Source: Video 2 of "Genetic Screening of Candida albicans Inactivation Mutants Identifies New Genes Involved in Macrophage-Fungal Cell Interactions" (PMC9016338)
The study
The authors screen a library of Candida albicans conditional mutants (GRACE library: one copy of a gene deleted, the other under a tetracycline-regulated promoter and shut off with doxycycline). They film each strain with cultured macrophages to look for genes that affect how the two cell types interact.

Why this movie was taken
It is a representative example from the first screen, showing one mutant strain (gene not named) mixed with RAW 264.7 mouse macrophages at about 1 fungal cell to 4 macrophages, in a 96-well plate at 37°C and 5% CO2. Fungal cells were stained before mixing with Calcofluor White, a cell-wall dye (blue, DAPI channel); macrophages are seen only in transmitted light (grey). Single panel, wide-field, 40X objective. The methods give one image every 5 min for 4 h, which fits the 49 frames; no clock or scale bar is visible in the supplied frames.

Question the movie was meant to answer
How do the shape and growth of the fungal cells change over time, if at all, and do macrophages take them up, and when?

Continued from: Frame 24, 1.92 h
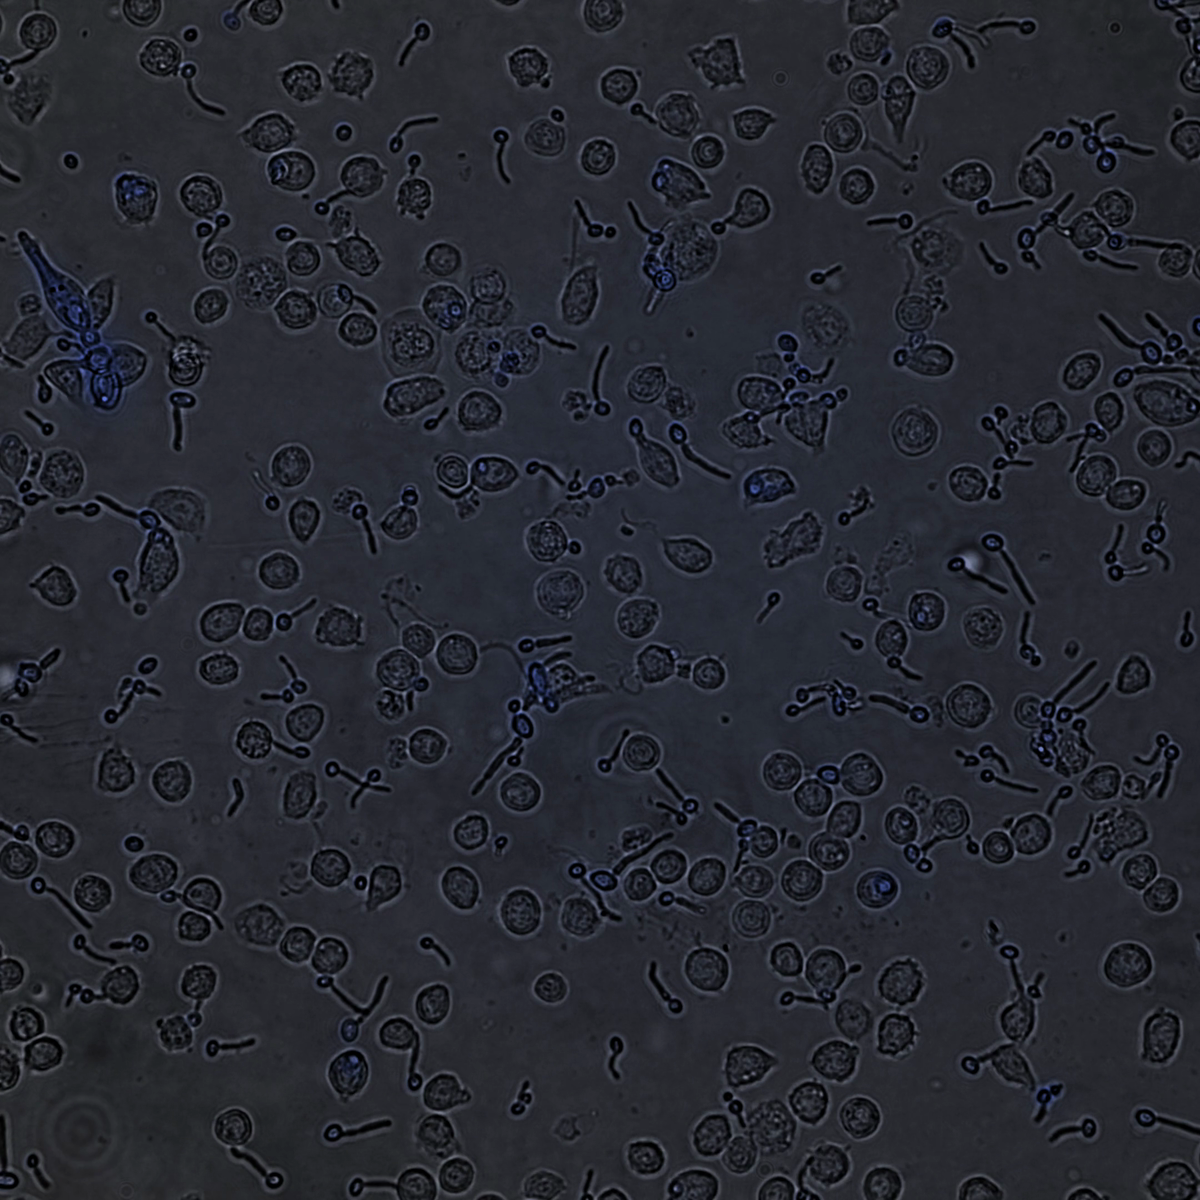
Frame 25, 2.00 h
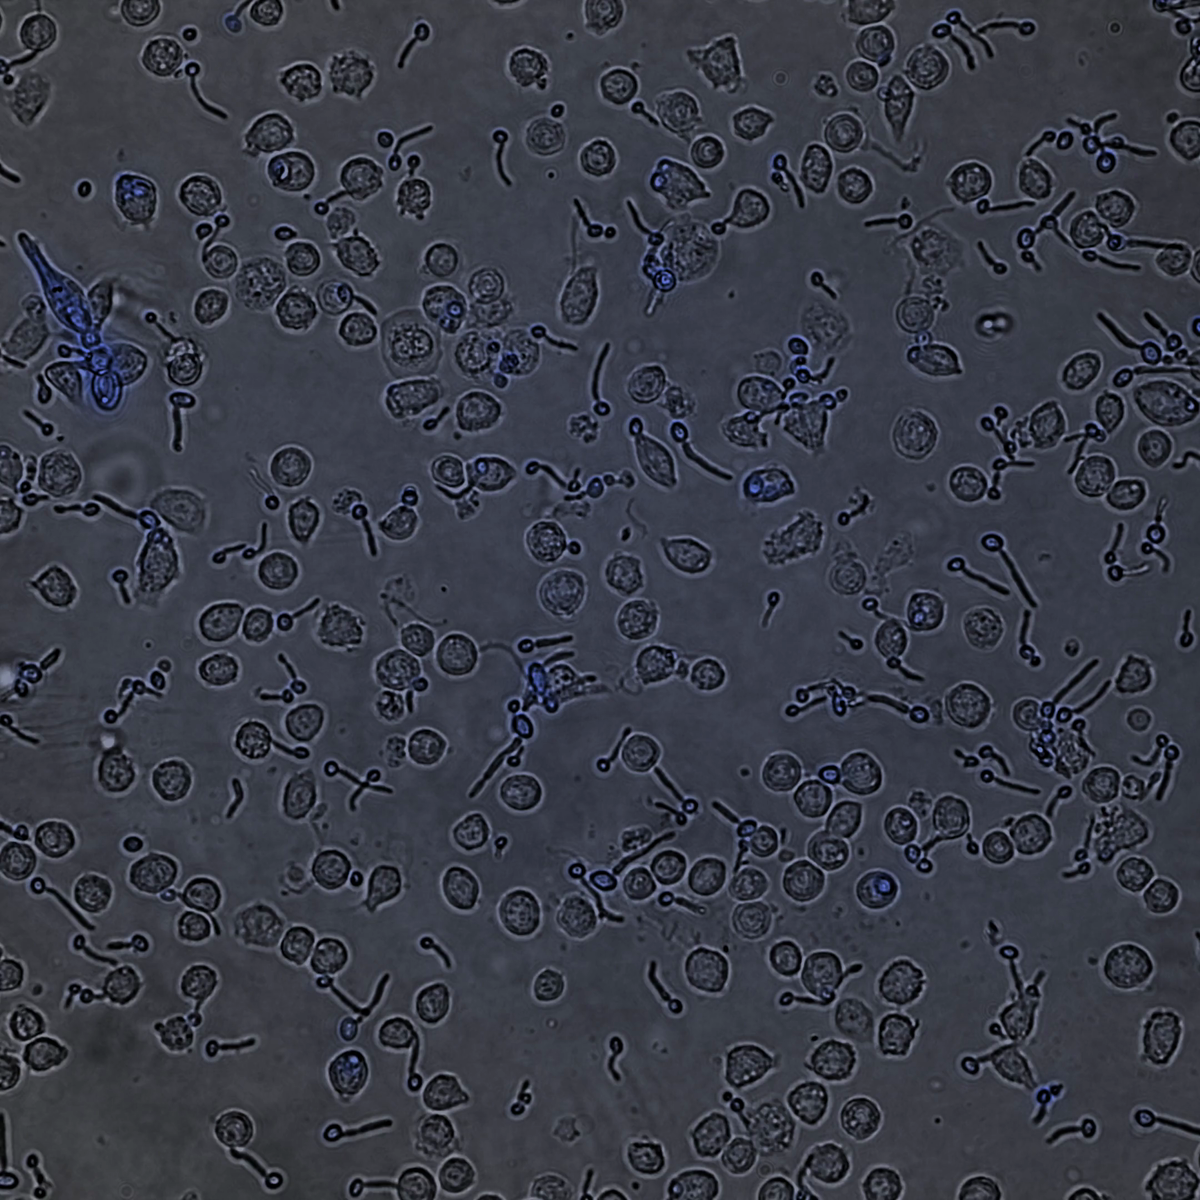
One tip-first engulfment finishes while another pauses. Right of centre, in the upper half, the pear-shaped responder has drawn in the rest of its fungal cell: the mother that sat at its narrow end at 1.92 h now lies within its outline, and the opposite end has become pointed. The swallowed germ tube points that way, so its tip is probably pressing on the membrane from inside. This macrophage was still round at 1.75 h, so it covered tube and mother within about 15 minutes. A germ tube alone is therefore no absolute barrier, although sealing is unproven.

The central macrophage remains a spindle drawn along its own tube with the mother outside. Holding that shape suggests continued adhesion and actin-supported tension. Near the right edge, the ragged macrophage closes its gap to a tubed cell and now overlaps its tube; ruffling or drift could explain this.

Labelled fungus persists inside most earlier-loaded macrophages with compact wall outlines. The exception is the one near the centre, where the stub beyond its edge still projects, only slightly longer than at 1.75 h. The brighter background prevents me from reading label intensity as a biological change. Free germ tubes barely lengthen.

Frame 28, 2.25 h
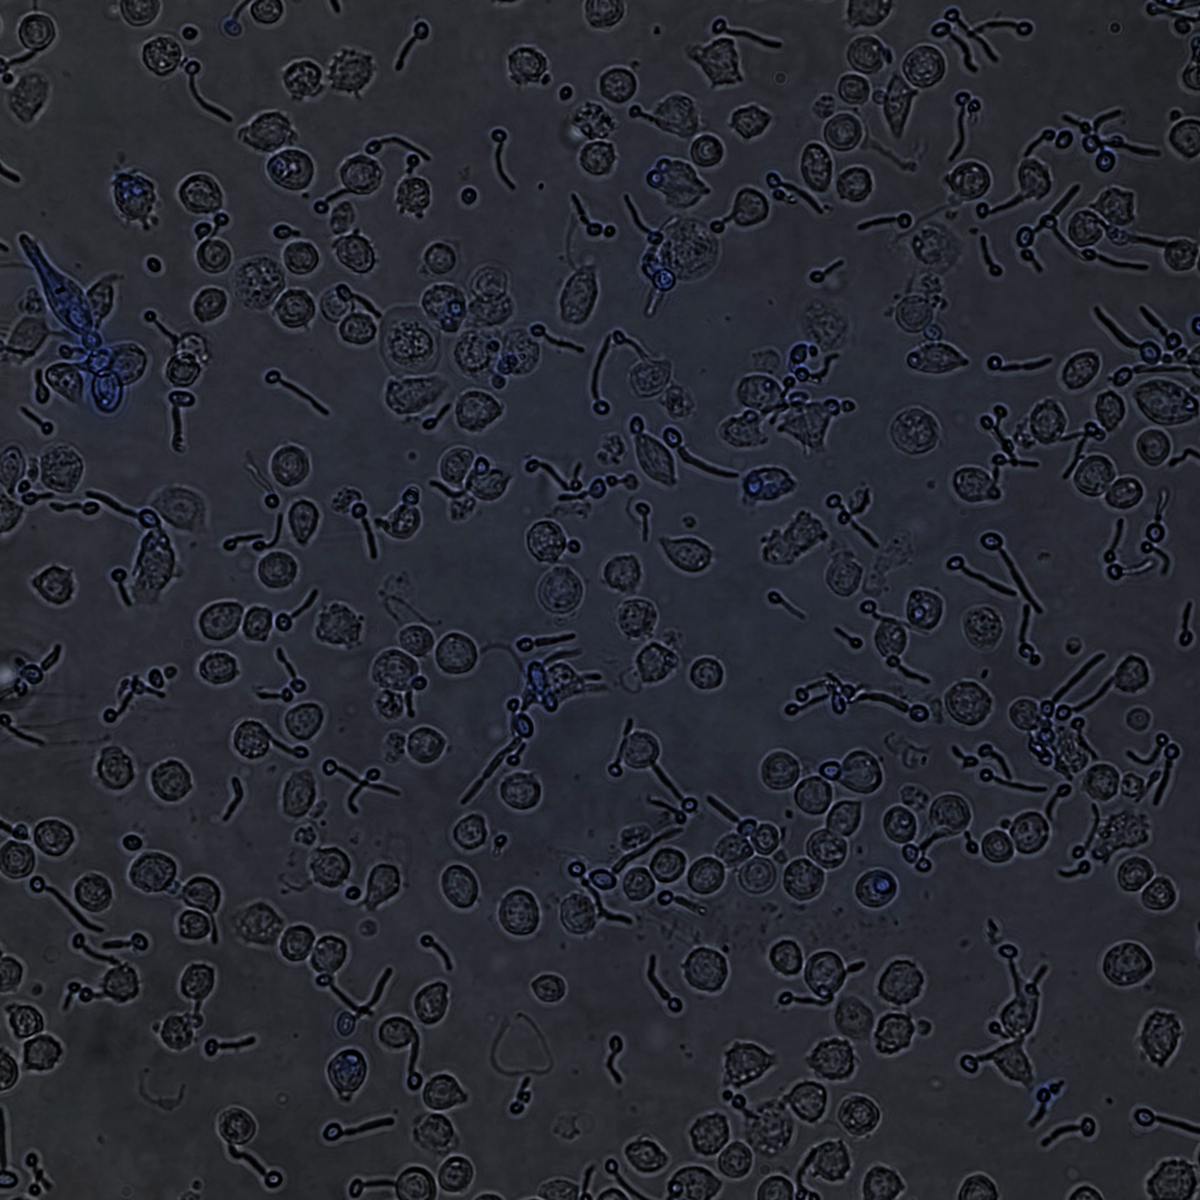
Fungal growth now runs ahead of uptake, inside macrophages as well as outside. Several free germ tubes have lengthened slightly while staying narrow, as sustained tip-directed secretion would produce. One near the centre has nearly closed its gap to a macrophage already carrying labelled fungus, so elongation itself can create contacts. Beyond the loaded macrophage at the centre, the earlier stub is now a distinct rod growing away from the cell body. Other cells appear in open spaces with long tubes already formed, so they probably germinated in suspension before settling.

Uptake is mixed. The central spindle keeps its shape with the mother outside. Left of and above it, the labelled mother that lay within a macrophage at 2.00 h is outside again, between two macrophages, so partial engulfment can reverse. In the macrophage bordering the yeast cluster, a labelled wall is now distinct in the interior, supporting uptake. Right of and below centre, the macrophage holding the wedged cell's tube again tapers toward the mother without enclosing it.

Above the pseudohypha-like chain, a loaded macrophage becomes ragged with short projections, more likely ruffles than escaping hyphae. In the upper middle, a lumpy, blebbing macrophage settles beside a round one that stays in place.

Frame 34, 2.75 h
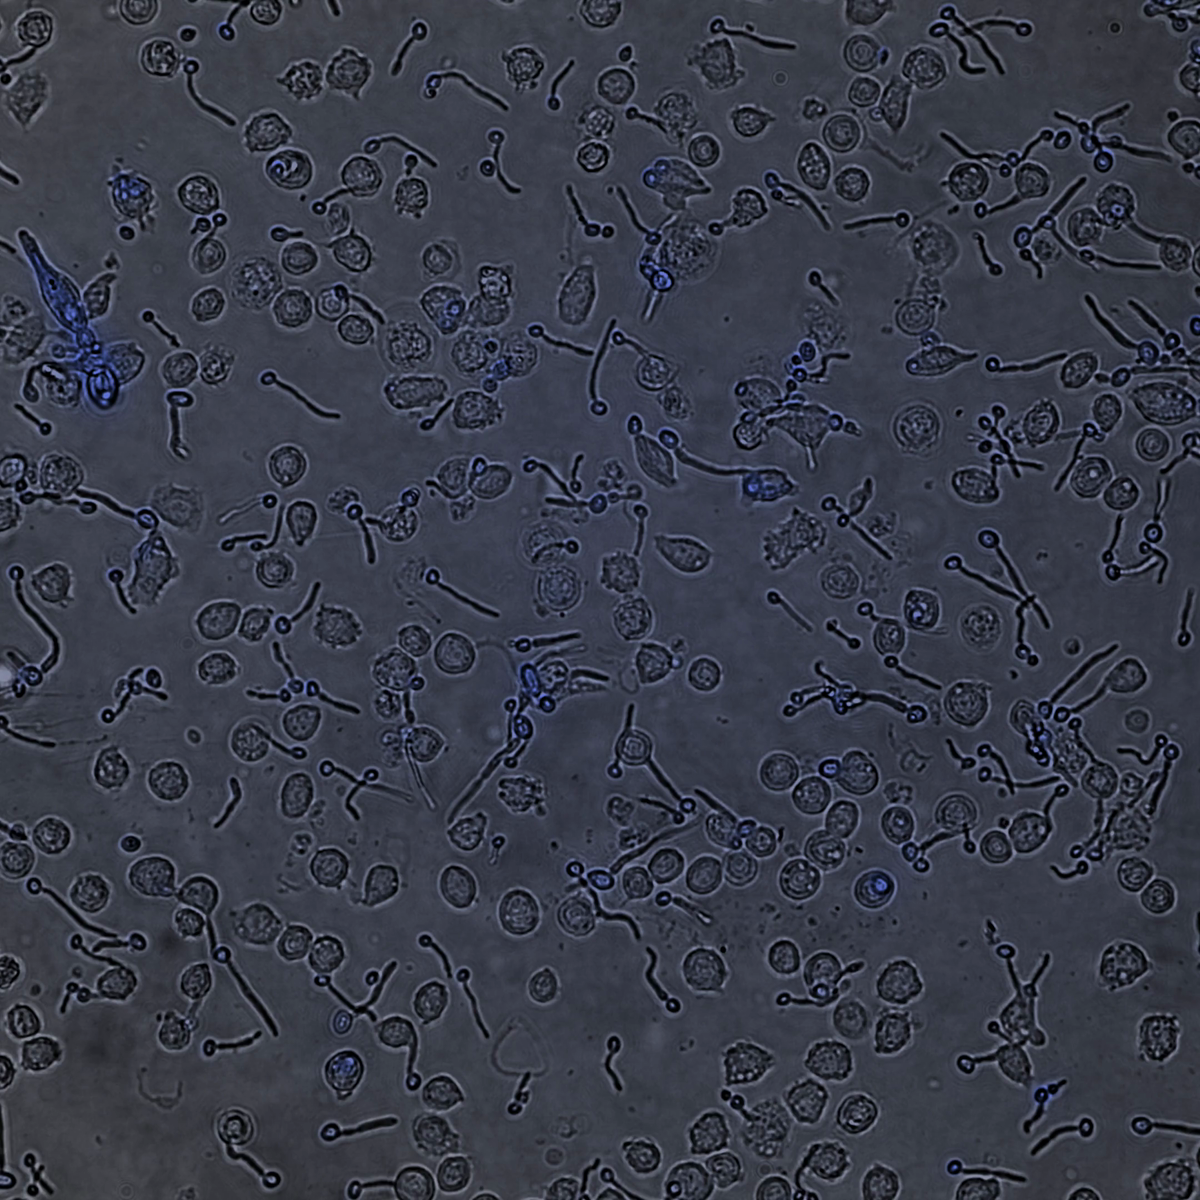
Hyphae keep growing, both free and from fungus already held by macrophages. Over 30 minutes, free germ tubes visibly lengthen and stay narrow, including the isolated one left of centre, consistent with sustained tip secretion. Beyond the loaded macrophage at the centre, a dark hypha has extended further from the cell body. It probably comes from fungus taken up by 0.42 h; whether it has pierced the membrane or still carries a sheath of it is not resolved. In the upper right half, the macrophage that enclosed a whole germinated cell is drawn into a longer pointed tail while the mother stays at its other end, so the enclosed hypha is probably pushing it out.

Growth also creates contacts: a tube right of centre now bridges to the next macrophage, and the one near the centre has reached the loaded macrophage it was approaching. More long-tubed cells appear in open spaces, probably by settling.

The central spindle still holds its tube with the mother outside. The pear-shaped macrophage above it turns ragged without enclosing its fungus. Near the upper right, a macrophage now holds a labelled mother within its outline, its tube projecting. Right of the chain, two neighbouring macrophages part; one still blebs.

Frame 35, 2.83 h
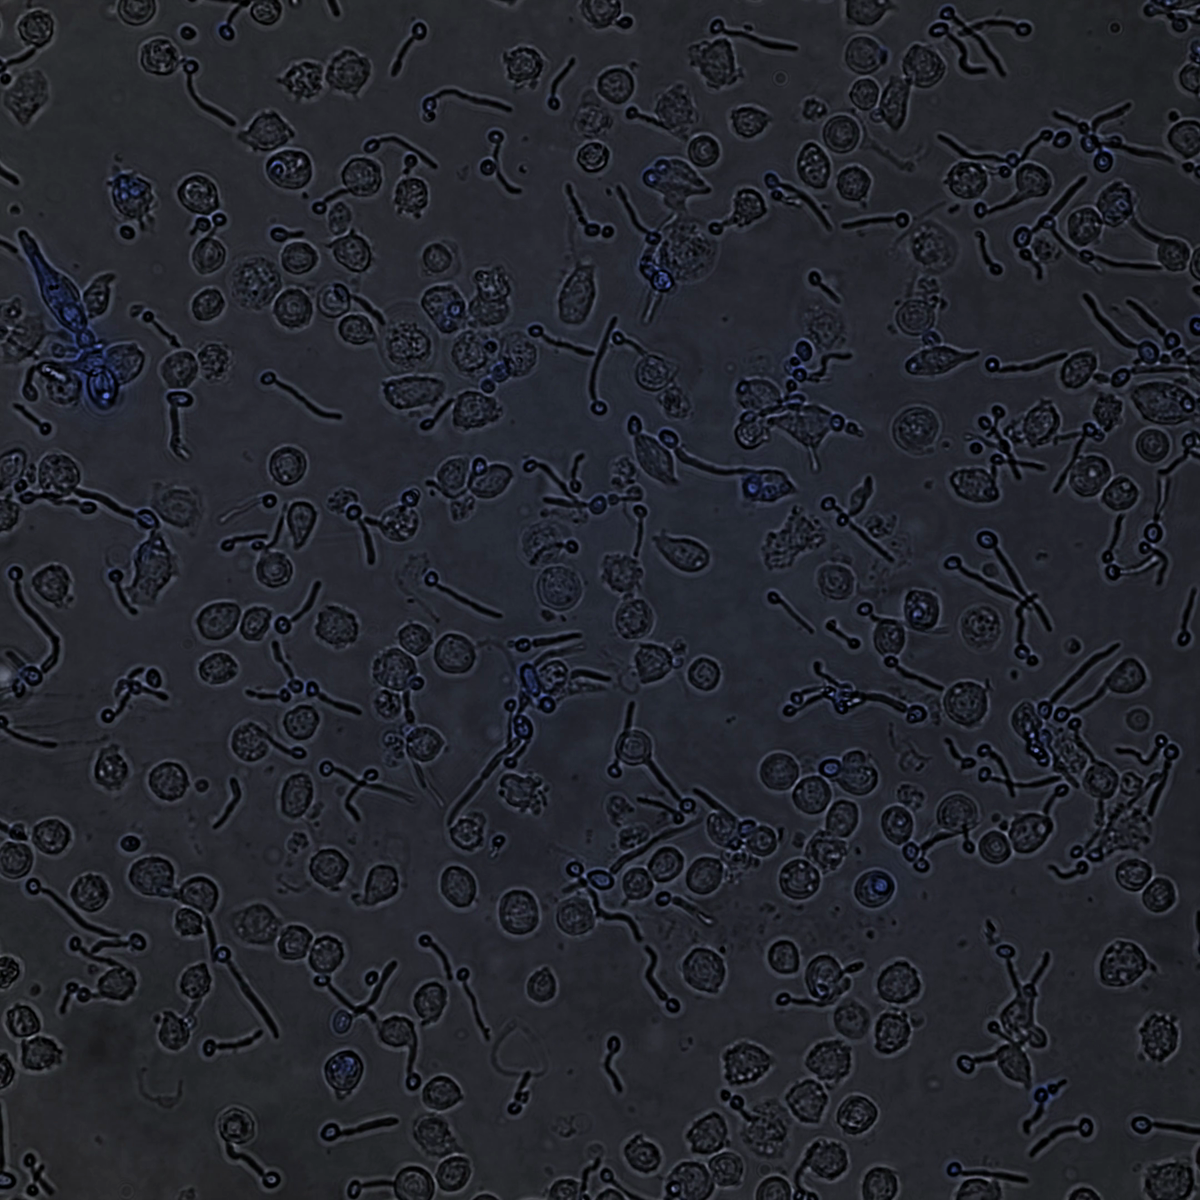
The clearest activity over these five minutes is in the macrophage surface, not in uptake or hyphal growth. Near the right edge, a smooth oval macrophage touching a tubed fungal cell becomes compact, dark and ragged, while that fungal cell stays outside. Right of centre, an already ragged macrophage breaks into a more irregular, lobed outline, and another left of the upper middle now bulges into rounded lumps, as does one just below centre. Rounded blebs suggest the actin cortex detaching from the membrane, as in early death, though ruffling could explain the milder cases. The cell right of centre is the most convincing case of damage. None is visibly pierced by a hypha, so fungal injury remains unproven.

The central spindle and its outside mother are unchanged, reinforcing that this engulfment is stalled. Free hyphae persist without measurable lengthening, and the tube bridging to a loaded macrophage stays attached. Calcofluor looks weaker along with the whole image, so it does not report label loss.

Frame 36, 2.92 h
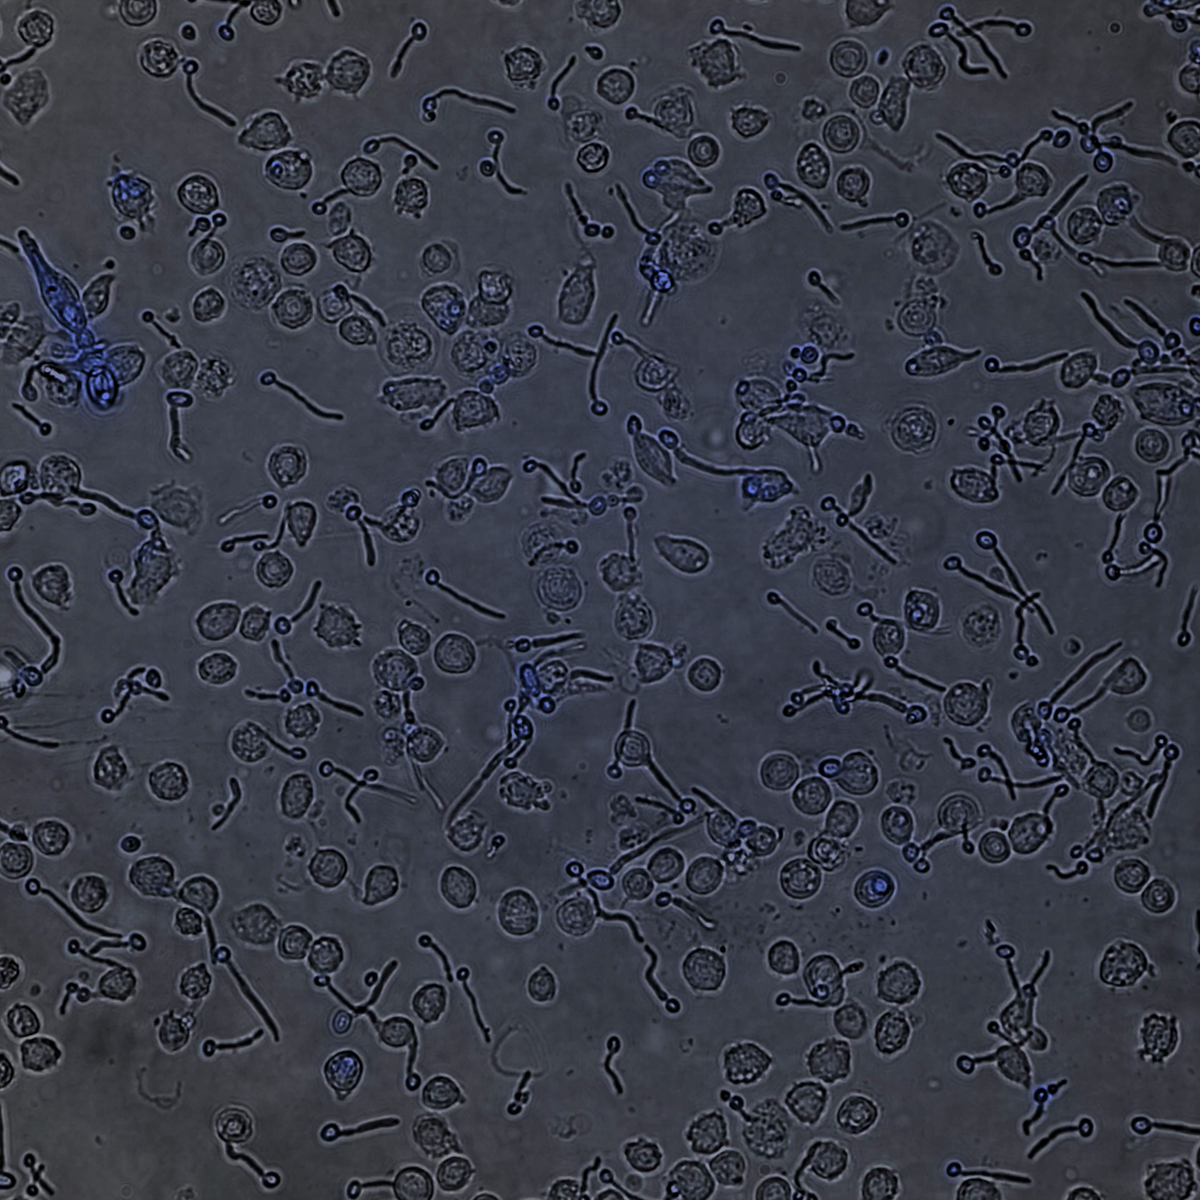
Macrophage surfaces stay restless over these five minutes, but at least one shape I took as possible early death proves reversible. Left of the upper middle, the macrophage that bulged into rounded lumps at 2.83 h is compact and smoother again. That recovery favours transient blebbing, in which actomyosin rebuilds cortex under each bulge and retracts it, or simple ruffling, over irreversible death. Below it, a smooth elongated macrophage now has a roughened edge, so such remodelling moves between cells. The ragged cell right of centre remains irregular, and damage is still possible there.

Below and right of centre, the macrophage that holds the wedged cell's germ tube still narrows against the labelled mother without enclosing it, so that slow, tip-first engulfment remains partial.

The central spindle is still stalled with its mother cell outside, and free hyphae barely lengthen in five minutes. The hypha beyond the loaded central macrophage persists, but I see no new one emerging from another loaded cell.

